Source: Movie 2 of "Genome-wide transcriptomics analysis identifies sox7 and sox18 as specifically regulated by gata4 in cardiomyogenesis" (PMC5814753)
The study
The authors use pluripotent animal cap tissue cut from Xenopus laevis embryos as an explant assay for heart muscle formation. Explants are normally driven towards heart muscle by injecting activin βB mRNA at the one-cell stage. Morpholinos (MOs) against sox7 and/or sox18 are added to test whether these genes are needed.

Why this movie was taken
It is the uninjected control for the sox7/sox18 morpholino series; the explants received no activin mRNA and no morpholino. Several explants lie together in one dish in a single view, filmed live when sibling control embryos had reached stage 45. The methods give a Leica M60 microscope with an MC 170 HD colour camera for the movies. No fluorescent marker is described for this movie; the colours are those of the tissue itself. Frame interval, playback speed and scale are not stated.

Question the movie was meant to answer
What shape do uninjected explants have at this stage, and what movement, if any, do they show?

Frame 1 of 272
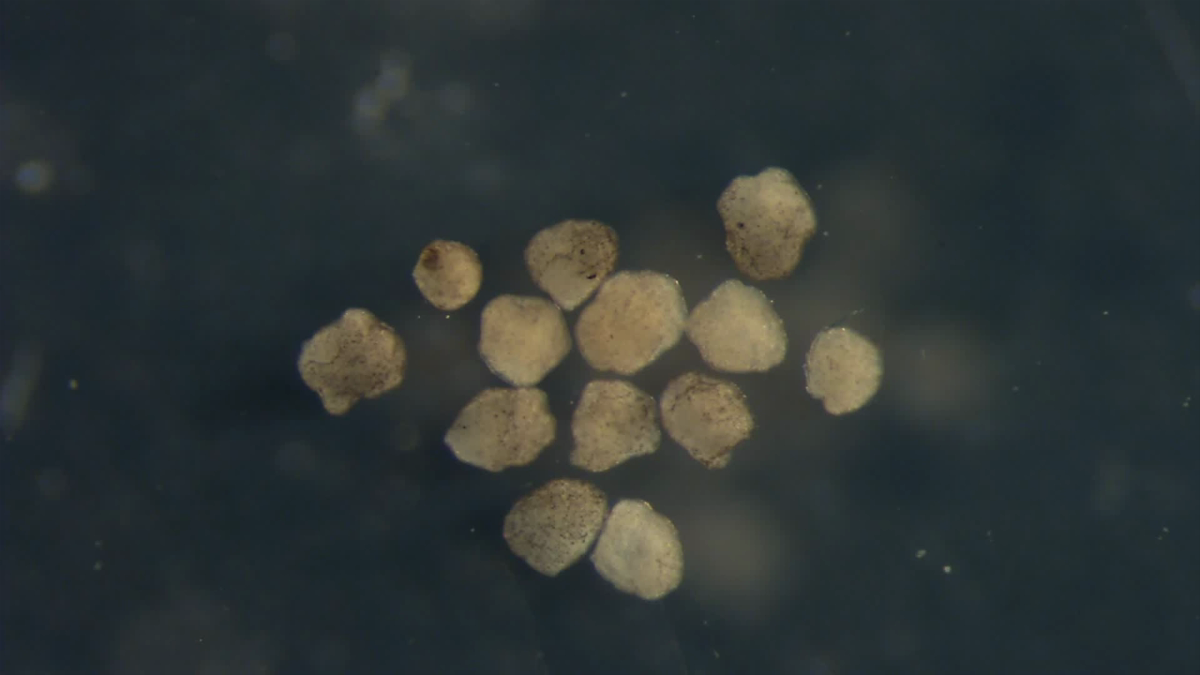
These thirteen explants are pieces of blastula animal cap, the pluripotent roof of the Xenopus embryo, cultured until sibling embryos became stage 45 tadpoles. Cap cells can form many tissues, but each fate needs a signal. Activin drives them through mesendoderm, and at suitable doses some become heart muscle that beats; the morpholino explants test whether that route needs sox7 and sox18. The caps here received neither, so they show what the tissue does unprompted. In other work, untreated caps round up and become atypical epidermis, including mucus-secreting cells and multiciliated cells whose beating cilia can push fluid and slowly turn an explant.

The explants fit that uninduced state: each is a compact, closed, roughly rounded mass with a lumpy or slightly puckered rim, and none is drawn out into the long shape that convergent extension gives mesoderm-induced caps. The tissue is opaque, probably because its cells still hold yolk, and the dark speckling is probably melanin inherited from the pigmented animal half of the egg, denser in some explants than others. No explant shows an obvious fluid-filled chamber or heart-like tube. A single frame cannot reveal movement, so the test is whether any explant contracts rhythmically, or only drifts or rotates as a whole.

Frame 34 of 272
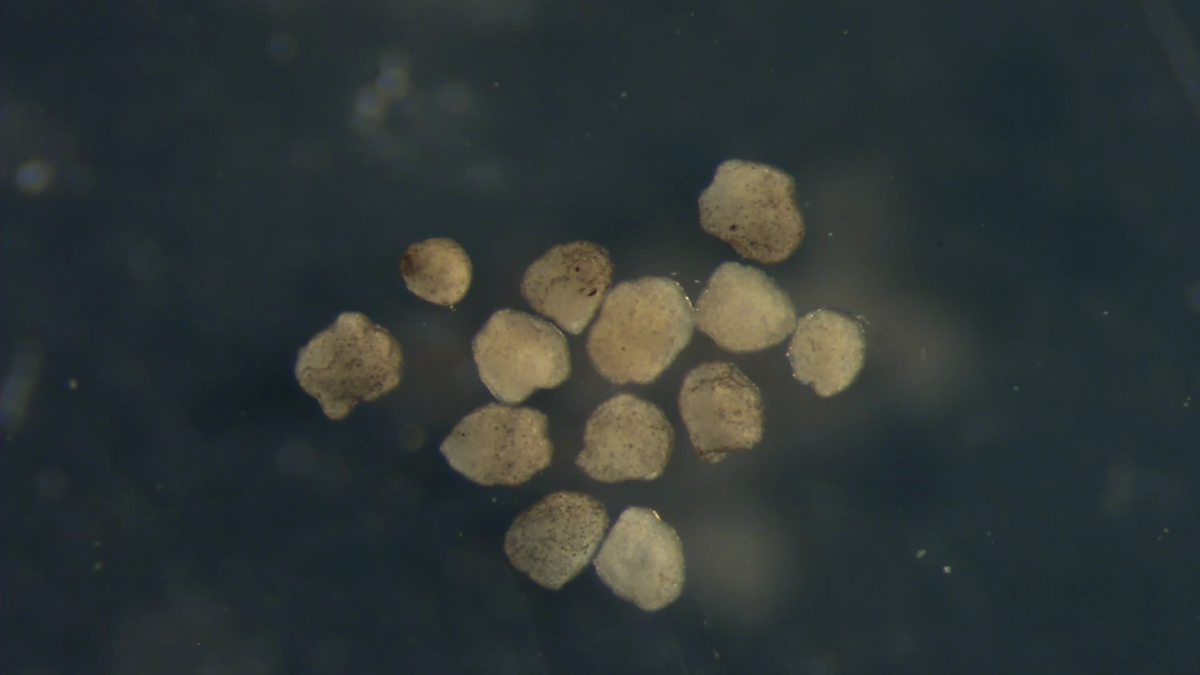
The explants are moving as whole bodies, each on its own path, and none visibly contracts. The outermost cap beyond the pale ones turns steadily, its pigmented end swinging sideways as it shifts, while the smallest cap's dark patch moves toward its edge, as if rolling. The pale cap at the far side closes on its neighbour, and a speckled cap below the largest one turns as it moves away from the row beside it. The leftmost cap hardly moves.

Background specks stay put, so this is not stage drift, and the differing directions and turns argue against one uniform current. The likeliest motor is multiciliated cells in the epidermis, too fine to resolve here; uneven patches would push and spin each cap differently, though flow from neighbours or convection could add to it. Outline changes, such as the rounder look of one lower cap, accompany turning and probably reflect a new viewing angle. These spaced frames could miss a brief beat.

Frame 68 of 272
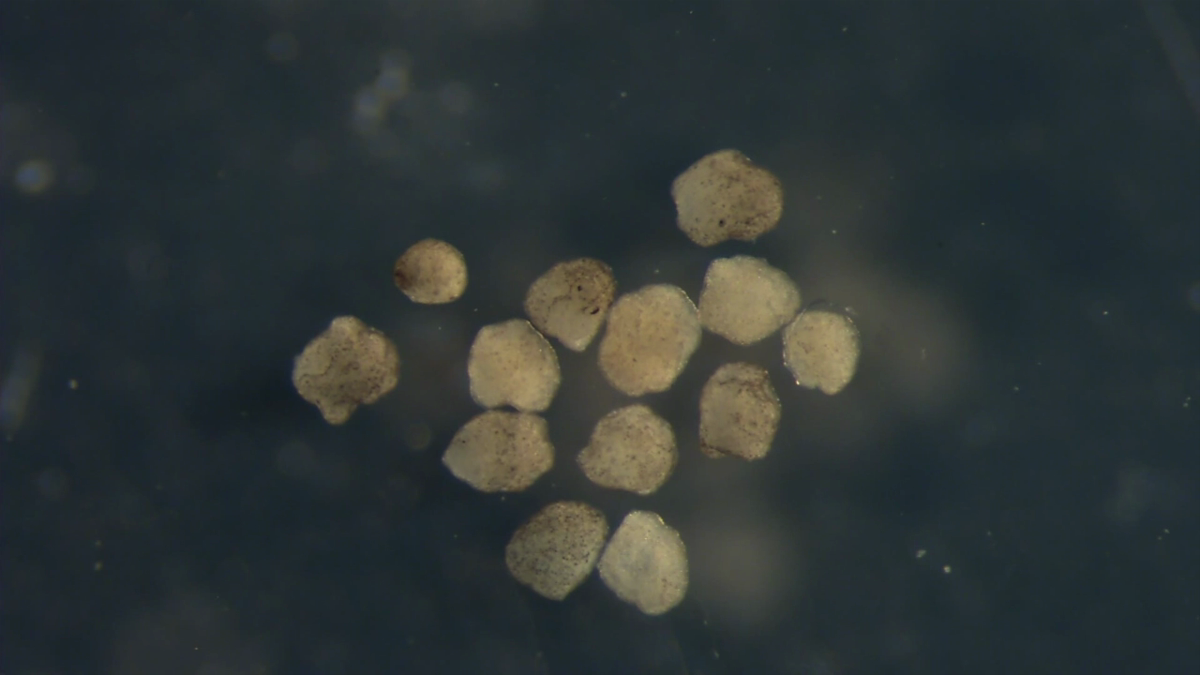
The caps keep gliding and turning as intact bodies, still with no sign of a beat. The outermost cap swings its pigmented end about 45 degrees further round while it slides sideways along the edge of the group, and the cap left of the largest one turns the opposite way, carrying its rim notch along the neighbour below. Opposite spins weaken a single current as the sole cause and fit each cap being pushed by its own uneven cilia, though the cilia remain unseen and local eddies are possible.

The dark marks in the cap beside the largest one keep their spacing as it shifts, and changes elsewhere build up in one direction rather than reversing, unlike cycles of muscle shortening.

The notched cap stays against its neighbour as it turns, yet both keep separate outlines. Freshly cut caps readily stick and heal together, so these surfaces are probably already sealed epidermis, perhaps with mucus reducing adhesion. Because the pair is in contact, friction or sliding neighbours could also be turning the notched cap.

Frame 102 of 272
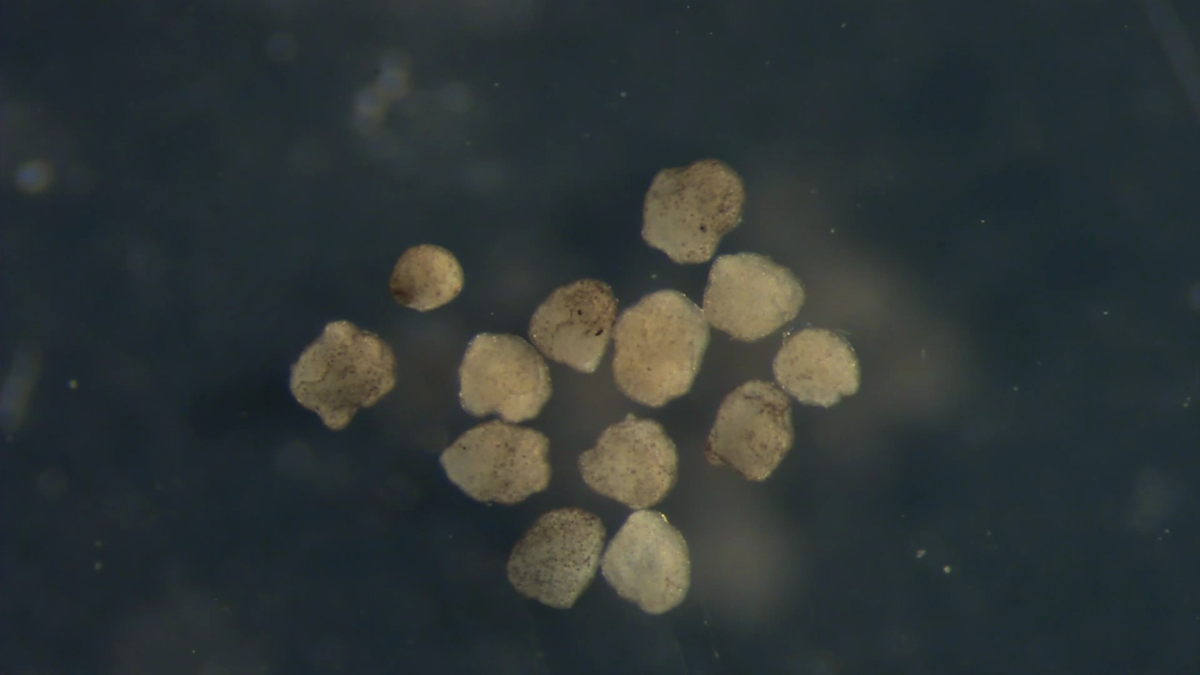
The caps go on turning and gliding as intact bodies, and again no part of any cap visibly shortens and relaxes. The outermost cap turns steadily by about 45 degrees, its pale lobe swinging from the side round toward the pale neighbour below it. Its path, until now sideways along the group's edge, starts to bend inward, as expected if the push is fixed to the tissue and changes direction as the cap rotates.

The speckled cap below the largest one spins the other way while sliding up against the small pale cap at the far side. As the gap closes, the small pale cap's turn roughly doubles, from about 19 to 43 degrees over an interval of this length. The speed-up begins just before they touch, so flow between them probably adds to its own torque and not every turn need be self-driven.

The leftmost cap only creeps and turns a few degrees, but steadily, so it is slow rather than inert: its ciliary forces are probably weak or balanced, or it drags on the dish. Touching caps keep separate outlines, which fits sealed epidermis.

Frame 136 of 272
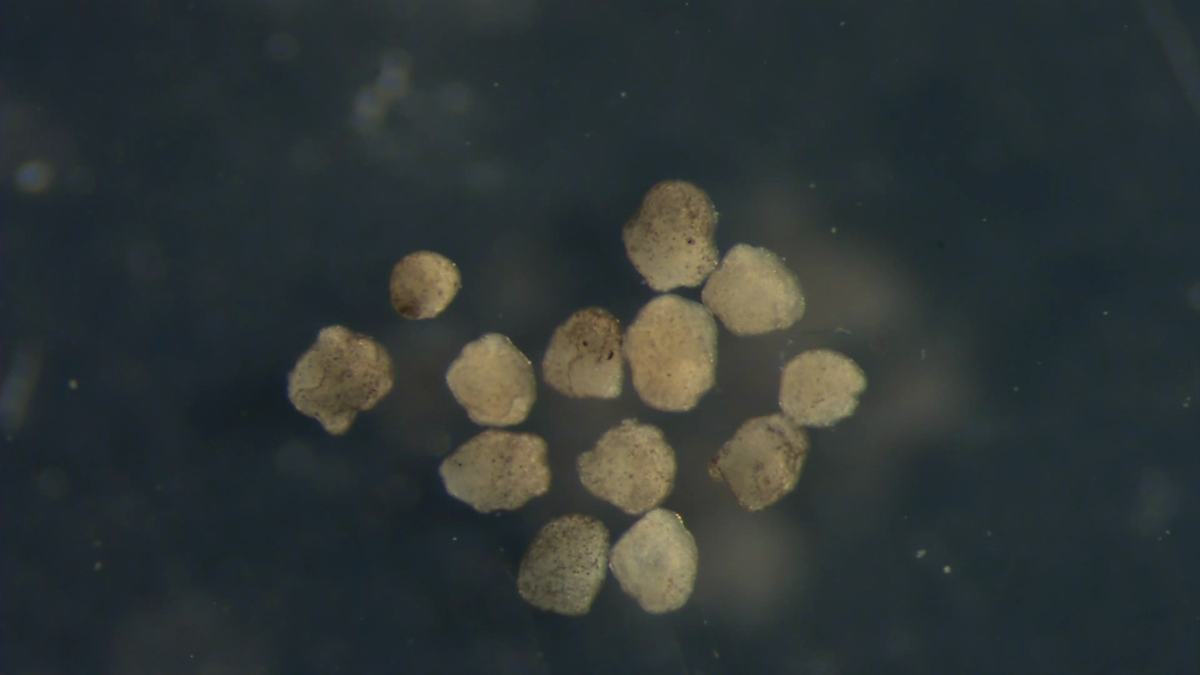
The caps remain in slow motion without a visible beat, and contact now shapes much of it. The outermost cap keeps turning in the same sense by about 40 degrees while it moves back into the group, ending against its pale neighbour and close to the largest cap. As it closes in, that neighbour turns about 20 degrees in the opposite sense, like a meshed gear, so the outermost cap is probably driving it by friction or by the fluid between them.

The speckled cap and the small pale cap travel together, also spinning in opposite senses. Either may be driving the other, so opposite spin in this pair is weaker evidence for two independent ciliary motors.

The notched cap left of the dark-marked one also rolls: its notch turns out of view as the dark-marked cap slides past and draws clear of it. The smallest cap stands clear of the others, yet its pigment patch still shifts around its edge, so contact is not required for turning. Lobes and pigment marks change position gradually, without repeated shortening and recovery, as expected without induced heart muscle.

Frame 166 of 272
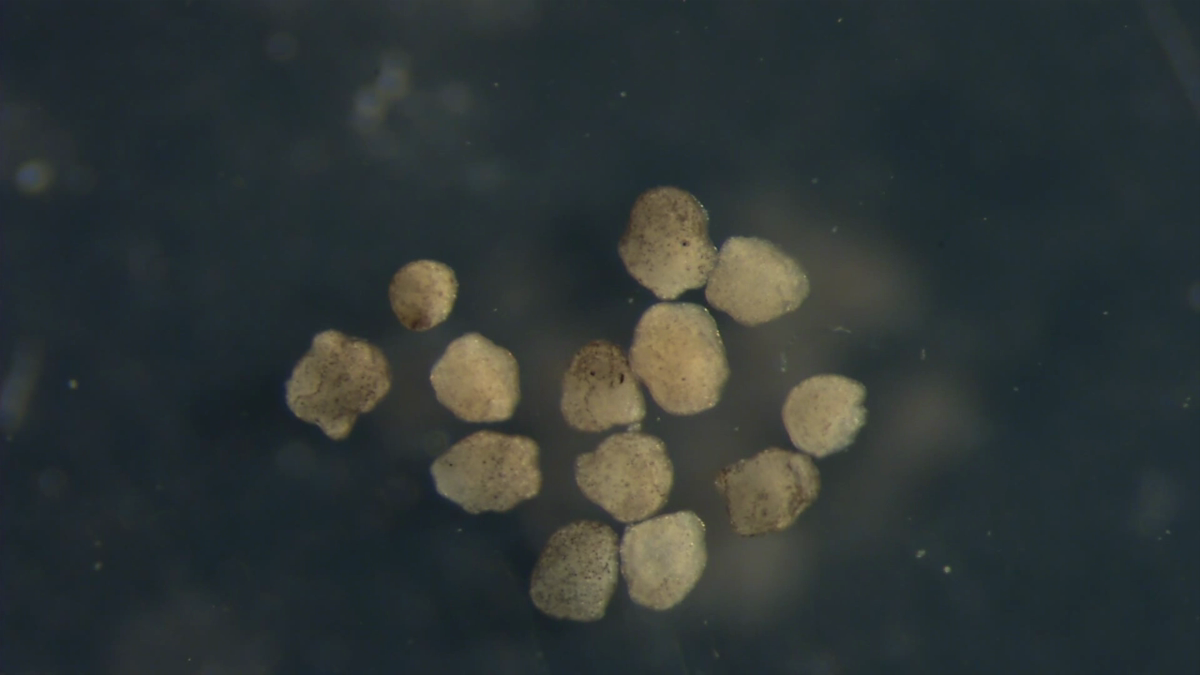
The outermost cap nearly stops turning now that it has docked, and it locks to its pale neighbour. Its rotation falls from about 40 to about 13 degrees, while the neighbour stops turning the opposite way and begins to turn in the same sense. Opposite gearing has thus given way to shared motion, which suggests that friction or sticky surface contact now holds the two together; reduced ciliary activity is not excluded.

The dark-marked cap slides along the side of the largest cap toward the one below, turning about 20 degrees as it goes. The largest cap turns in the same sense by about as much, so its moving flank may be carrying the dark-marked cap along, besides any ciliary push of its own. The pale cap on the other side, now clear of both neighbours, moves away and stops the turn it had made while touching them, so that turn may have been driven by contact.

The speckled cap and small pale cap keep travelling together, both still turning. The isolated smallest cap carries its pigment patch further round, and the leftmost cap creeps slowly. Displacement builds up smoothly, with no visible sign of beating muscle.

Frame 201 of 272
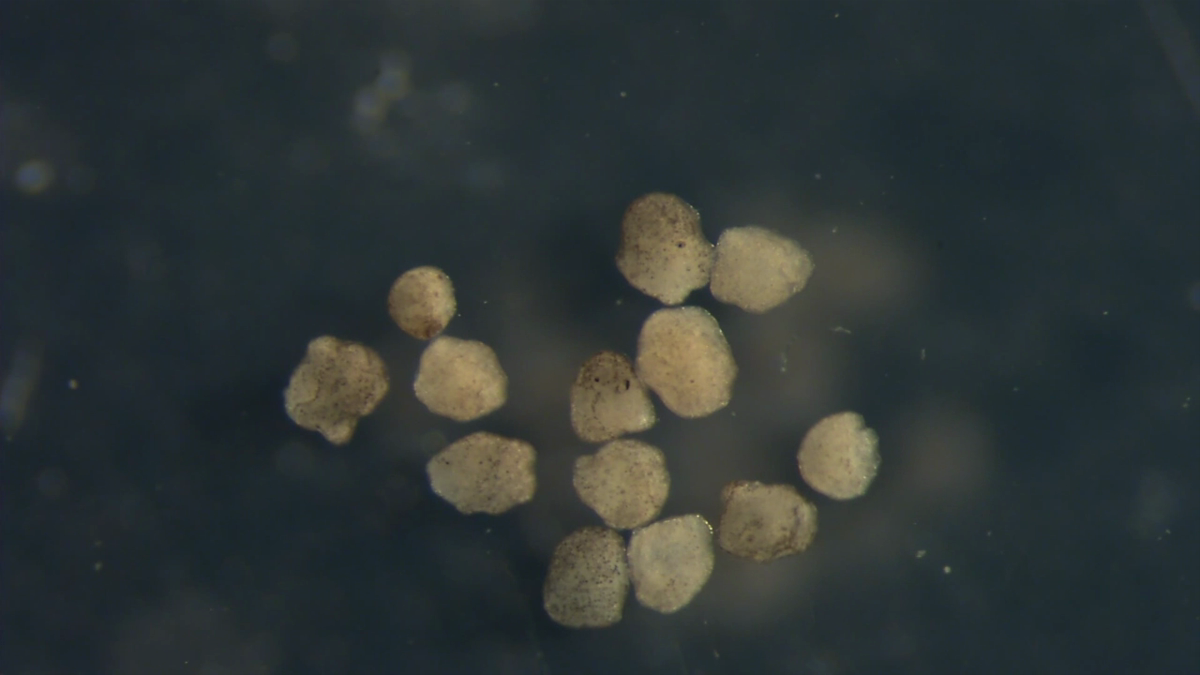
The caps are still pushed slowly as whole bodies, and contact holds some together while others move freely. The outermost cap and its pale neighbour now turn as one rigid unit: each rotates about 11 degrees in the same sense, and the line joining them swings by the same amount. Their surfaces are therefore not sliding, so friction, mucus or early adhesion probably links them, although both outlines remain.

In the far-side pair, the small pale cap travels around the speckled one as the two keep turning in opposite senses, and a narrow gap opens between them by the end. Their contact is therefore loose rather than a tissue bond; if both keep spinning once apart, that would favour separate ciliary motors over gearing.

The dark-marked cap reaches the cap below and slows almost to a stop. The pale cap below the smallest one moves up close to it while turning the opposite way to its earlier spin, so that spin was not set by fixed cilia alone; lost contact or the earlier roll could account for the change. Movement builds gradually, and no cap shows a shortening-and-recovery cycle.

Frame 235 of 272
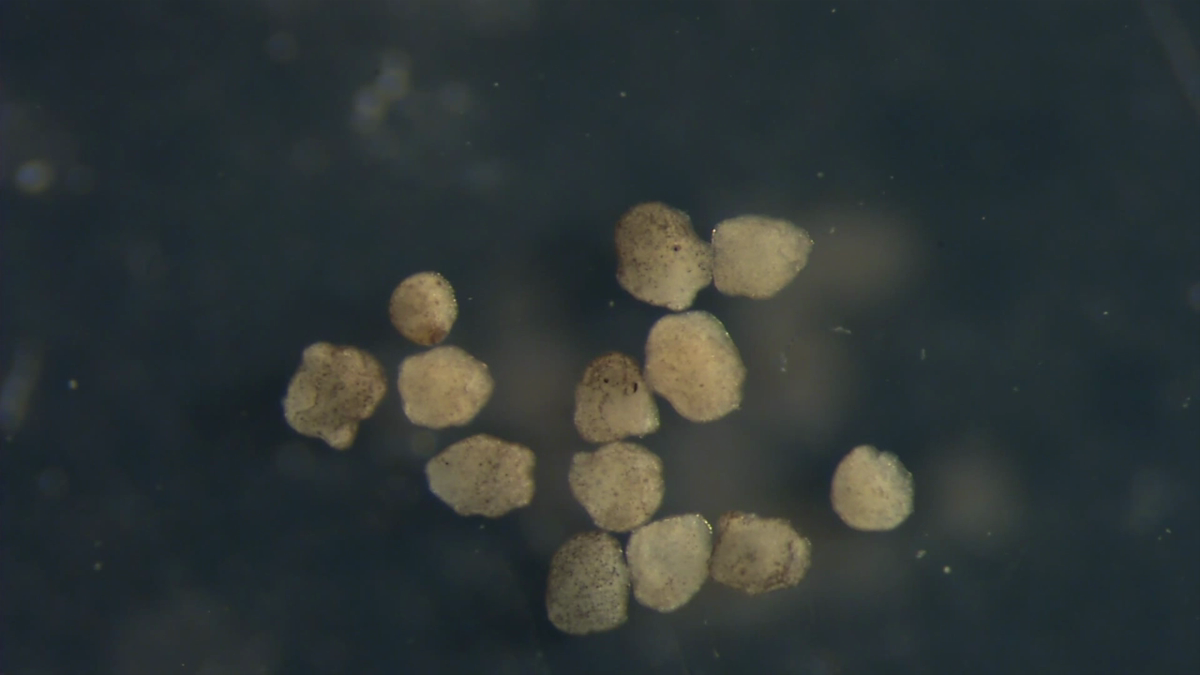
The far-side pair has separated, giving a test of whether one cap was driving the other. The small pale cap keeps turning in the same sense, by about 27 degrees against 36 in the previous interval, and glides off with nothing touching it. Its spin therefore does not need its partner, which favours its own ciliary torque, although shear in the surrounding water remains possible. A loose speck in its path starts to move ahead before the cap arrives, so the cap pushes water before it.

The speckled cap behaves differently. It turns a few degrees more as it glides away, then stops turning once it docks against the pale cap at the end of the lower row, and slides along that cap's flank. Contact probably holds its rotation while a net push remains.

The outermost cap and its pale neighbour go on turning slowly as one unit. The pale cap below the smallest one drifts toward the leftmost cap, still turning the opposite way to its early spin. Movement still builds up smoothly, with no visible shortening and recovery in any cap.

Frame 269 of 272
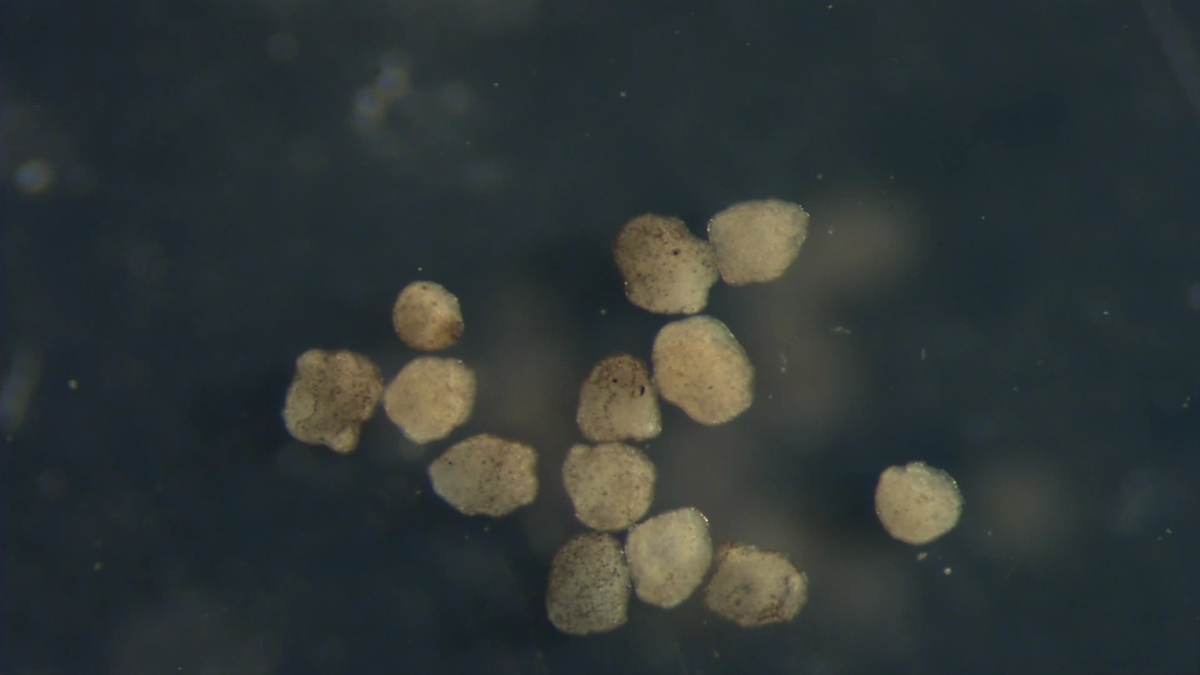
The small pale cap keeps turning and gliding steadily away from the group with nothing touching it, covering about half its own width while its rim notch swings toward its trailing side. Sustained spin at an almost unchanged rate, about 28 degrees, supports its own ciliary torque. A loose speck ahead of it is swept aside before the cap reaches it, while specks on the dish floor beside it stay put, so water is moving around the cap. The speckled cap, docked, slides along its pale neighbour's flank almost without turning.

The outermost cap's pale neighbour swings its tapered end outward, but the outermost cap turns by the same 14 degrees, so the two still rotate as one unit. The pale cap below the smallest one reaches the leftmost cap without visibly joining it, and the leftmost cap turns a little faster. The smallest cap's pigment patch continues round its edge.

These uninduced caps remain compact, drifting and turning with no visible shortening-and-recovery cycle. That fits ciliated epidermis rather than beating heart muscle, but cilia and tissue identity were not shown directly.

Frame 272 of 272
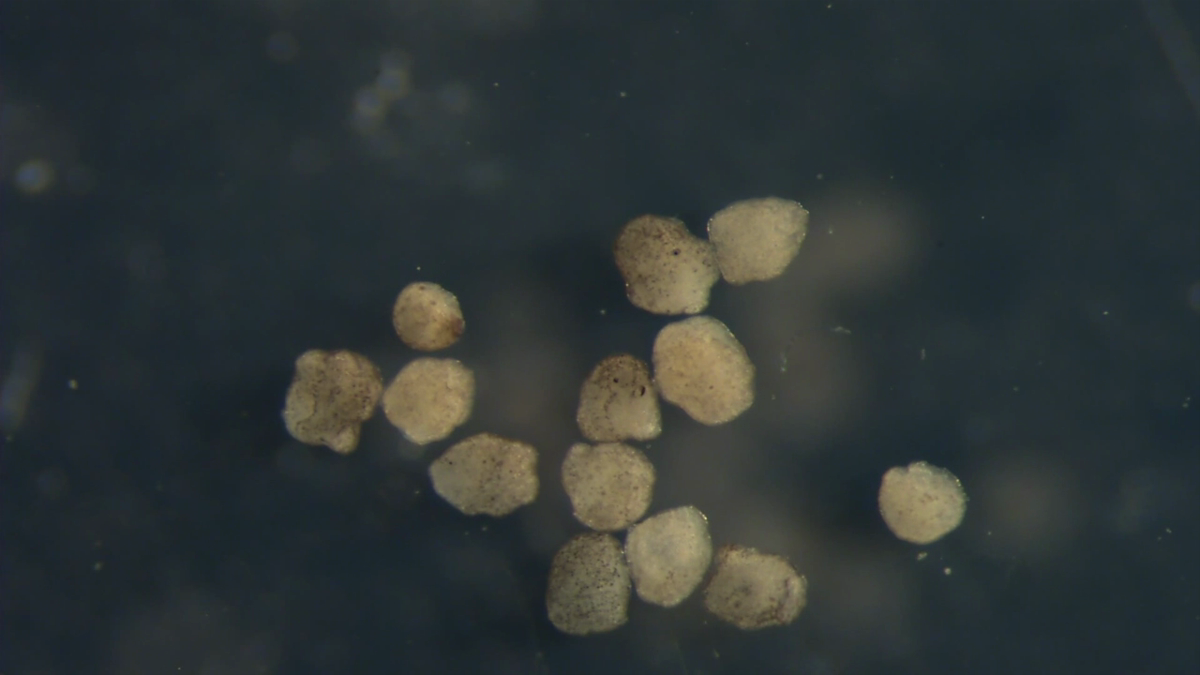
The caps continue as before over these last few frames, which include one repeated picture and so hold very little new time. The small pale cap glides a little further from the group, keeping its outline and rim notch. The speckled cap also goes on sliding along its pale neighbour at an unchanged rate, so being in contact has stopped its turning but not its travel. A push without a pulse is what many cilia beating out of step would probably give, since their strokes average out; a muscle twitch should instead deform the tissue and then let it recover.

Specks lying on the floor beside the small pale cap stay put, so the dish is not shifting, although such specks would not reveal a gentle current above them. The other touching caps hardly move, perhaps because contact adds drag, but this interval is too short to show that their cilia have slowed. No cap contracts here. The frames cover too little time to exclude a rare beat on their own, and the ciliary motor remains inferred.

